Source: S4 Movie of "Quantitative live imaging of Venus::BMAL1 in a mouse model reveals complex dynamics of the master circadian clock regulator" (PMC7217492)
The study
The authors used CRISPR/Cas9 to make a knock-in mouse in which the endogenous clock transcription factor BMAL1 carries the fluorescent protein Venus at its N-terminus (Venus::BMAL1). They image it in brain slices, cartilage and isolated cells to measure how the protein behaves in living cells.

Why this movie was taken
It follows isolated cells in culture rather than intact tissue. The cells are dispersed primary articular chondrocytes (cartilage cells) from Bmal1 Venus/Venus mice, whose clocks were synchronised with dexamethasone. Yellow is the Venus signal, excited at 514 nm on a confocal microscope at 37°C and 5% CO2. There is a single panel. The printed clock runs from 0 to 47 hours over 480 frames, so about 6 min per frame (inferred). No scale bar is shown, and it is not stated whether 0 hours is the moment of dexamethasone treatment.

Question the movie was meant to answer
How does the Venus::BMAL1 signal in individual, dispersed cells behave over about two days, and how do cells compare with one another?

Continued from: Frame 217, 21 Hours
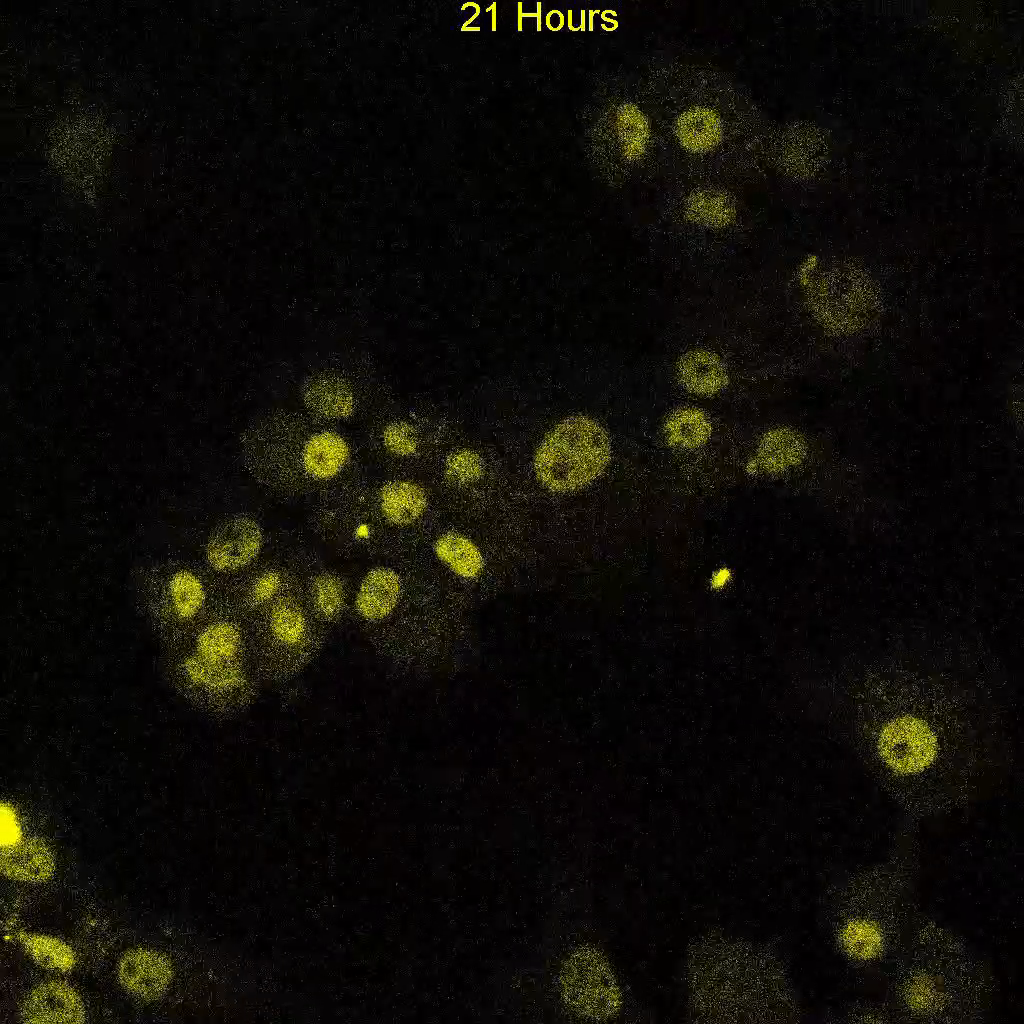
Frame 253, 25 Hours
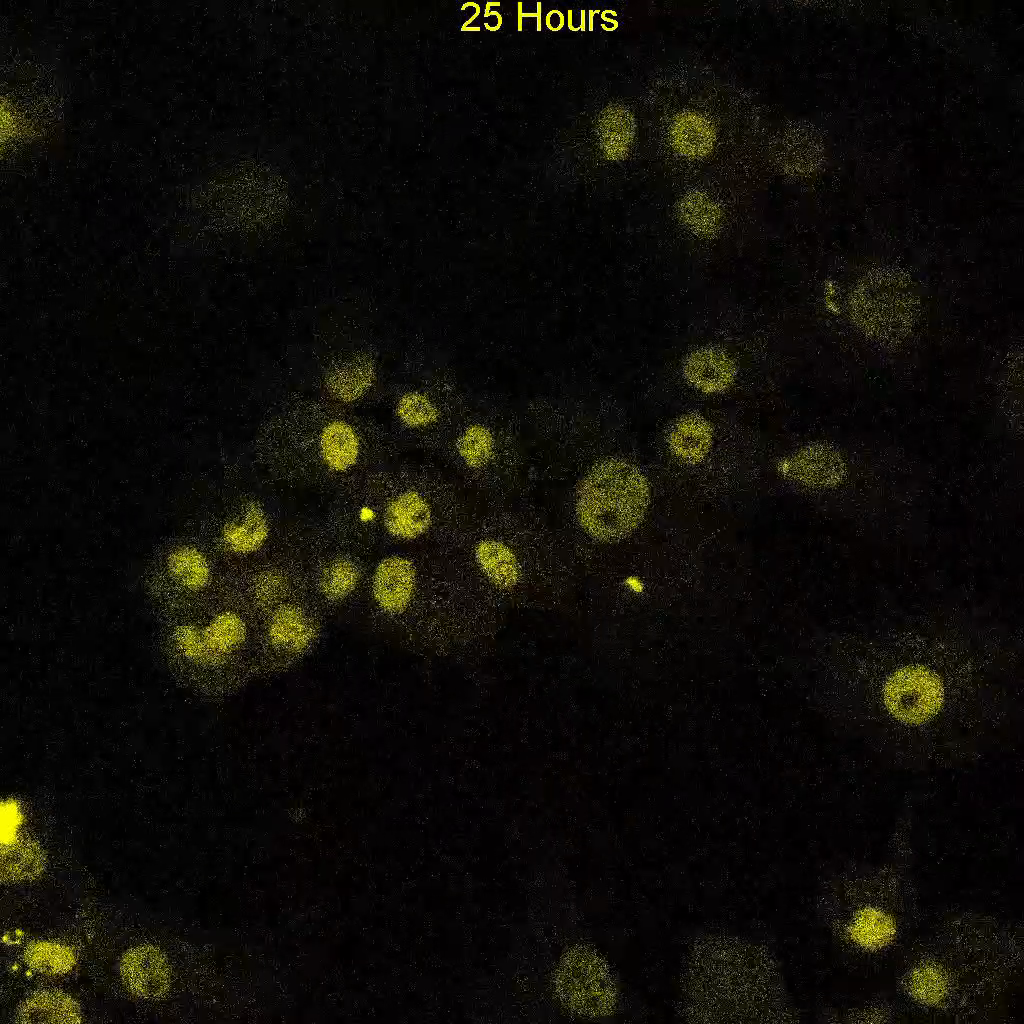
The two daughter chondrocytes complete their nuclear BMAL1. Already near nine-tenths of their mother's concentration when last seen, their small nuclei match it by about 22.5 hours, show nucleolar holes and then change little. Within the imaged plane the two nuclei together hold somewhat more signal than the mother's did, so new synthesis may have added to reimport, though nuclear height is not measured. Their rise follows division, so it says little about clock phase.

Elsewhere BMAL1 shows no shared trend. The largest nucleus and the compact one on the ring's right side both dim as they move outward. The formerly faint, flat nucleus on the ring's left shrinks by about a quarter, becomes notched and brightens by nearly half with little change in total signal, so packing explains its gain. One small lower-ring nucleus fades around 22–23 hours and then returns, which fits a change of focus better than protein loss. About a day in, the population has held roughly level since its early rise.

The stacked lower-left nuclei end side by side, as expected if they had overlapped. The ring loosens as the cells along its right side spread apart.

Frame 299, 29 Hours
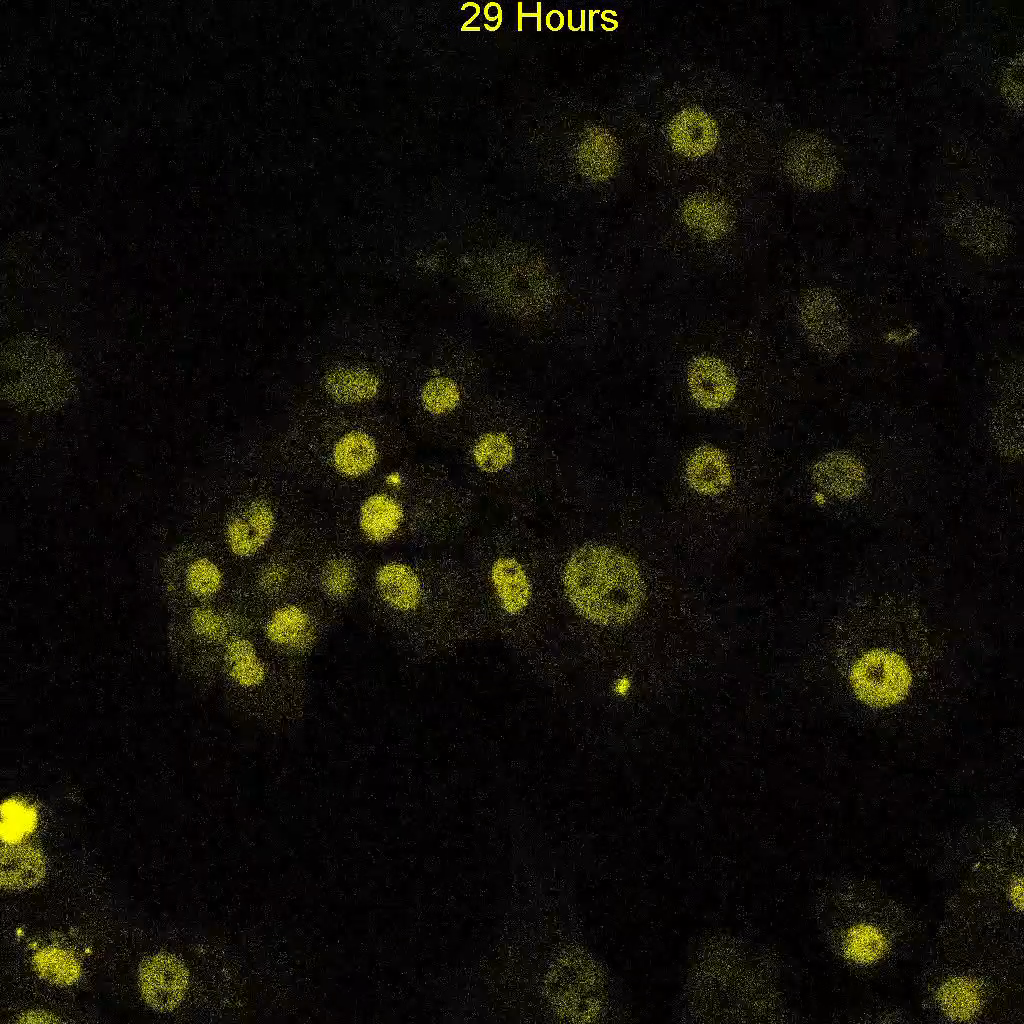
A second chondrocyte, the broad, faint one on the upper right side of the field, divides. Just before 26 hours its nucleus is still distinct; about 15 minutes later BMAL1 fills a larger, rounded area without a nucleolar hole. A cleavage furrow then splits it in under half an hour, and two dim bodies draw apart. No chromosomes are visible, but dispersal followed by furrowing makes division clear. Small nuclei reappear by about 28 hours, and by 29 hours one nearly matches its dim mother while the other still lags, a recovery of about the same pace as in the earlier pair.

The earlier daughters keep nuclear BMAL1 similar to their neighbours', and there is still no clear field-wide rise or fall. The central compact nucleus brightens by about a fifth late on with little loss of area, so packing alone does not explain it.

A faint, solitary cell crosses the open space toward the upper ring about ten times faster than grouped cells move, supporting the idea that neighbours restrain migration. The largest nucleus continues down with a bright body ahead of it, keeping roughly the same spacing; that body may be an autofluorescent inclusion in, or debris on, the same cell.

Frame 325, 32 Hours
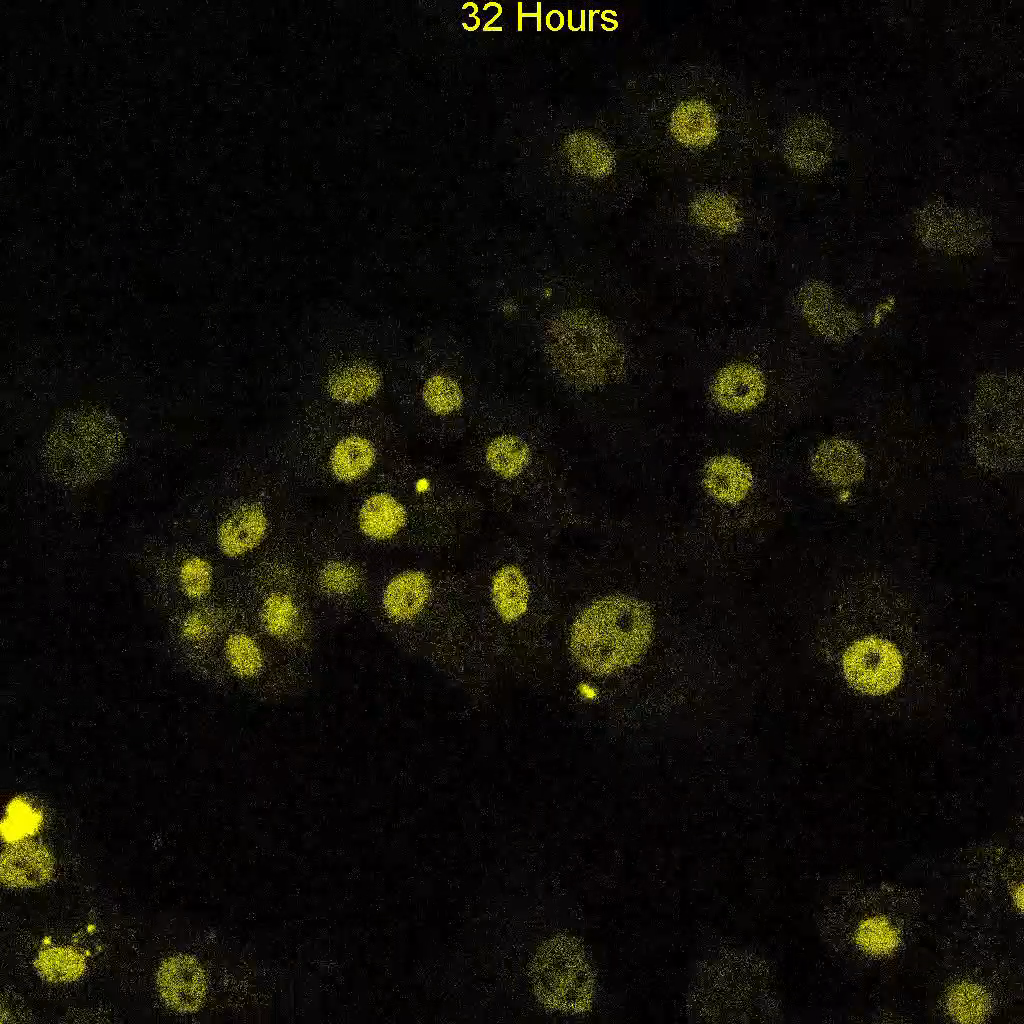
BMAL1 rises again across the population. Between about 29 and 31 hours nearly nine in ten tracked nuclei gain signal, typically by a tenth, and then hold the new level. Nuclear edges are no sharper and the haze around the nuclei does not brighten, so neither a focal shift nor a general gain in the imaging explains it; new or more stable BMAL1 does so better. The first shared rise began near 5 hours, about a day earlier, so a recurring, low-amplitude circadian wave is now plausible, though two rises cannot prove a rhythm.

The largest nucleus moving down into the gap is a strong example: it gains about a fifth with no loss of area and its nucleolar holes sharpen. The second pair of daughters on the upper right side also brightens but stays dim beside its neighbours about six hours after division. Because their mother was dim too, this more likely reflects low BMAL1 or a flat shape than unfinished reimport.

The solitary cell continues diagonally between the ring and the right-hand group, and another faint, isolated cell moves inward from the left. The body ahead of the largest nucleus swings beneath it and the gap narrows, so the constant spacing I noted does not hold. At the ring's left end, one faint nucleus blurs into haze, probably leaving the focal plane.

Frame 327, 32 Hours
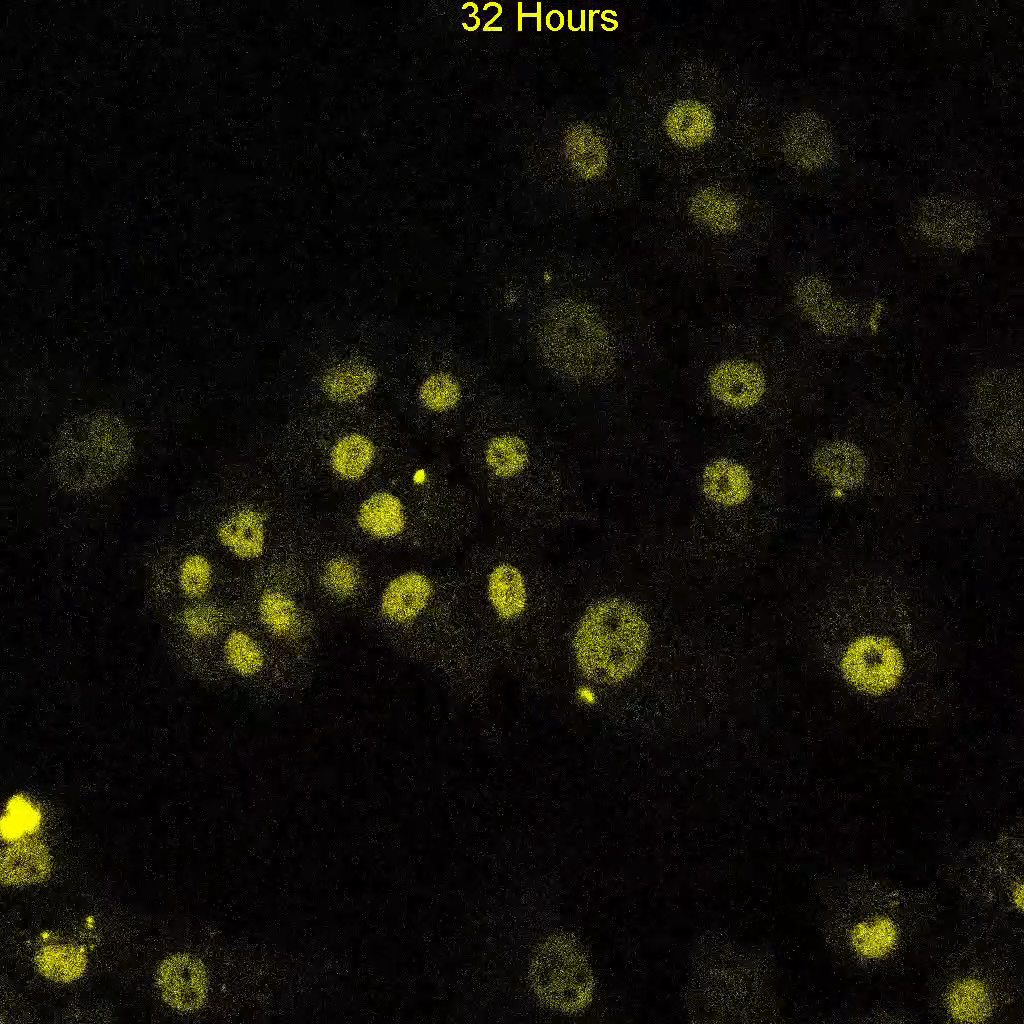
BMAL1 stays nuclear at essentially the same level in nearly every chondrocyte. Only about 12 minutes have passed, too short for a circadian rise or fall to show, so the small brightness differences say nothing about clock phase.

Nuclear shape changes faster. The topmost nucleus at the ring's left end goes from a smooth oval to an angular outline with more open nucleolar holes, probably because cytoskeletal forces deform or turn it as the cell crawls. The largest nucleus, in the gap, becomes narrower and more upright, and more nucleolar holes come into view without a clear gain in signal. The plane cut through it can therefore change within minutes, so focus or orientation may have added to its earlier brightening, although most other nuclei brightened in the same hours.

The faint isolated cell at left continues inward, while the solitary cell between the groups drifts the opposite way. A brief shift shared by all cells then reverses, so it is stage movement, not migration.

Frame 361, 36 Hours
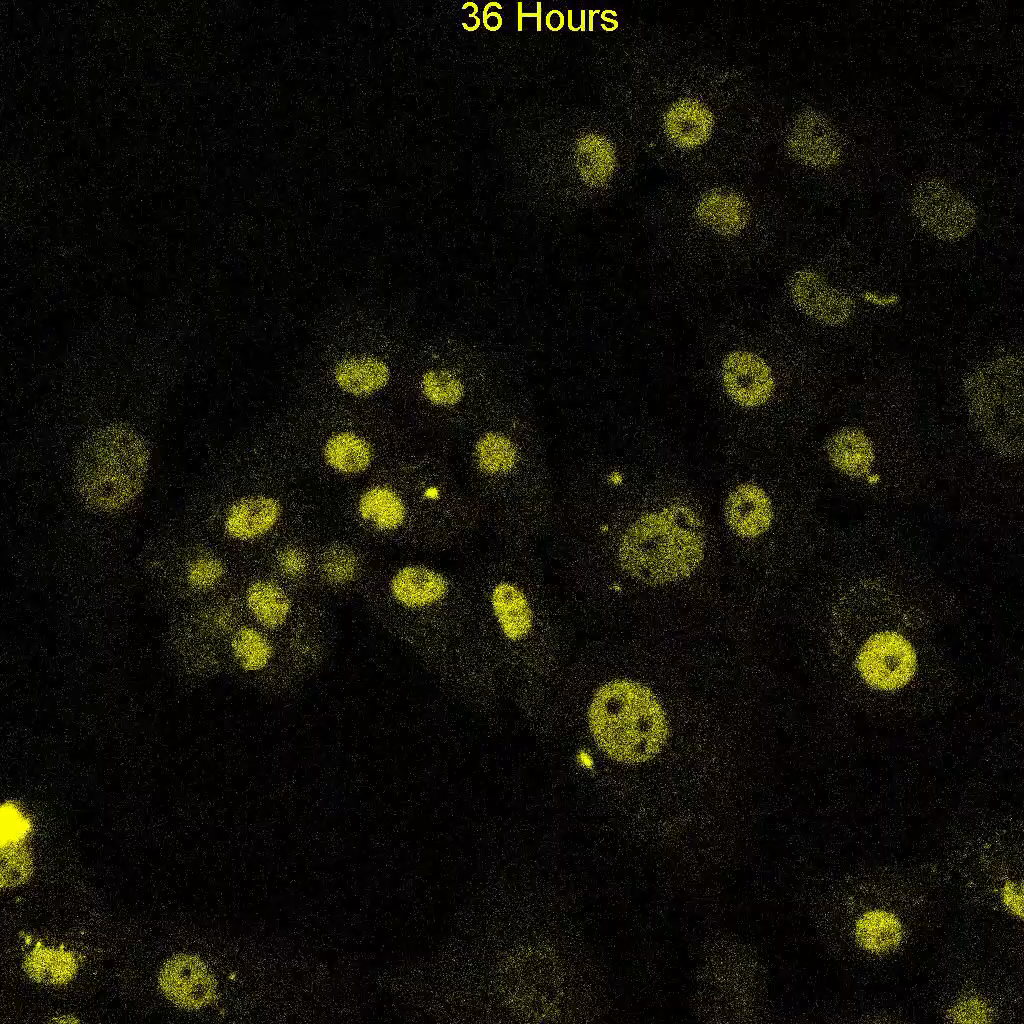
BMAL1 stays nuclear and drifts slightly higher: about two-thirds of nuclei gain, typically a few per cent, so the shared rise seen around 29–31 hours is tailing into a plateau. Two faint, migrating chondrocytes gain more conspicuously. The solitary cell travels down between the ring and the right-hand group; its nucleus brightens mainly late, nucleolar holes emerge and its outline turns lobed. The isolated cell at left also gains signal and a visible hole. Late, sharper detail in both suggests better focus, perhaps added to new BMAL1.

In contrast, the nucleus near the bottom centre fades to haze within about half an hour, around 33–34 hours, while its neighbours hold. That is too abrupt and private for a synchronised decline; it more likely left the focal plane.

The largest nucleus continues down and gains further signal at nearly constant area, and its bright body keeps pace, favouring association with the same cell. Two lower-ring nuclei elongate and turn, probably under cell traction.

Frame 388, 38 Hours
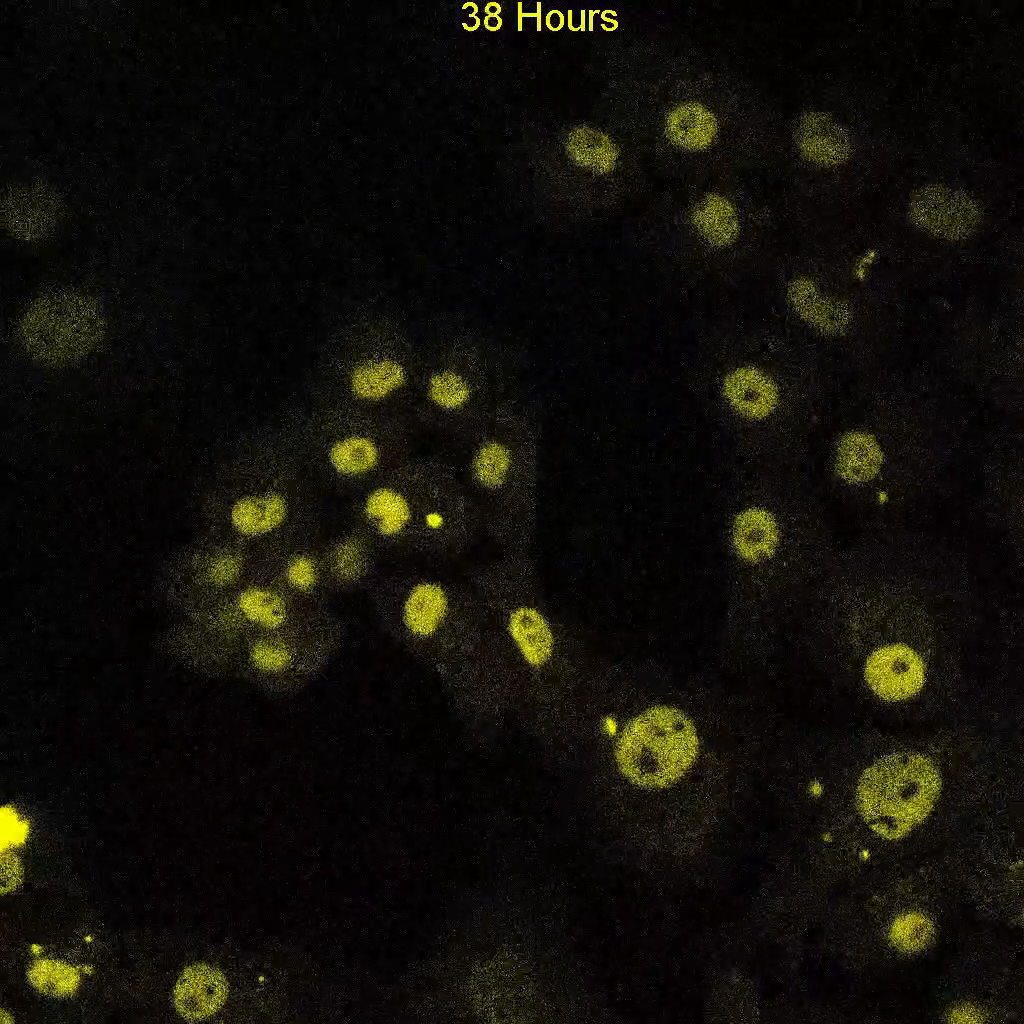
BMAL1 stays nuclear with no shared rise or fall in the population; the two fast, solitary chondrocytes that brightened earlier now go separate ways. The one between the groups passes the large nucleus and lodges near the bright cell of the right-hand group, covering several nuclear diameters in about two hours. Its nucleus dims and blurs on the way, then regains signal and clear nucleolar holes, with a pocket at its lower edge that may be a fold or cleft. Small granules travel with it, so they are probably lysosomes or other autofluorescent cargo.

The isolated left cell reverses and moves up and away; its nucleus loses signal and its hole. The quick reversal supports focus or flattening over new BMAL1 for its earlier gain. Another faint cell enters behind it.

The large nucleus turns as it moves sideways, carrying its largest nucleolar hole one way, while the bright body swings round the other way. The body therefore moves independently of the nucleus, probably in the same cell's cytoplasm.

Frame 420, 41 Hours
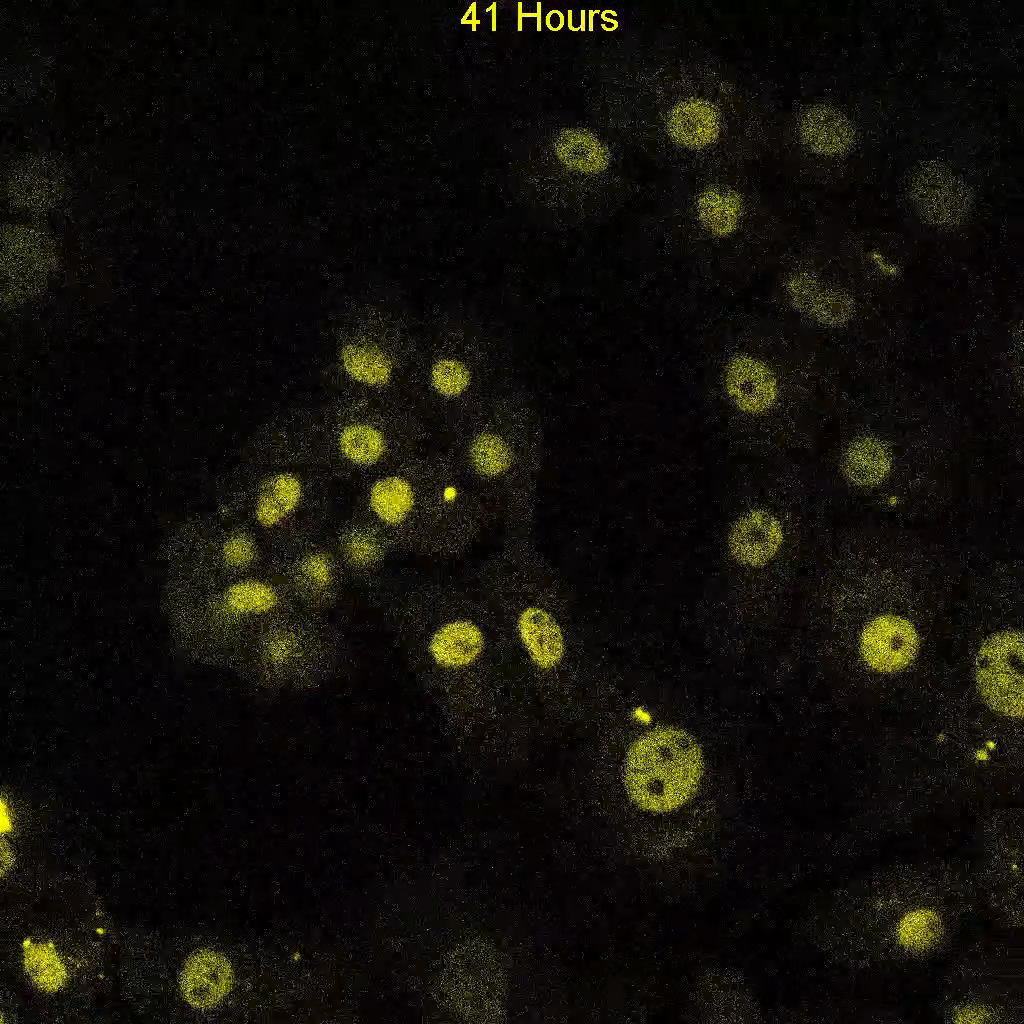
BMAL1 stays nuclear but slips slightly across the population: four in five nuclei lose signal, typically about 5%. Nucleolar holes stay visible and nuclear edges stay sharp, which suits a modest shared fall in protein, or bleaching, better than lost focus. It follows the plateau after the second rise, so it could be the downward side of a shallow wave, though it is small enough to need support from later hours. The largest nucleus below the ring and the bright right-hand one lose only a little.

The solitary chondrocyte was only pausing beside the bright right-hand cell, not lodged there as I wrote. It stays almost still until about 40 hours, then moves quickly outward and is partly out of the field by 41 hours. Its granules follow on the trailing side, supporting cytoplasmic cargo. Its BMAL1 and nucleolar holes persist, so this move, unlike the last, brings no clear change of focus.

At the ring's bottom, the lowest nucleus blurs to haze within the first hour or two, probably leaving focus, while a neighbour at the inner margin turns sideways but stays bright.

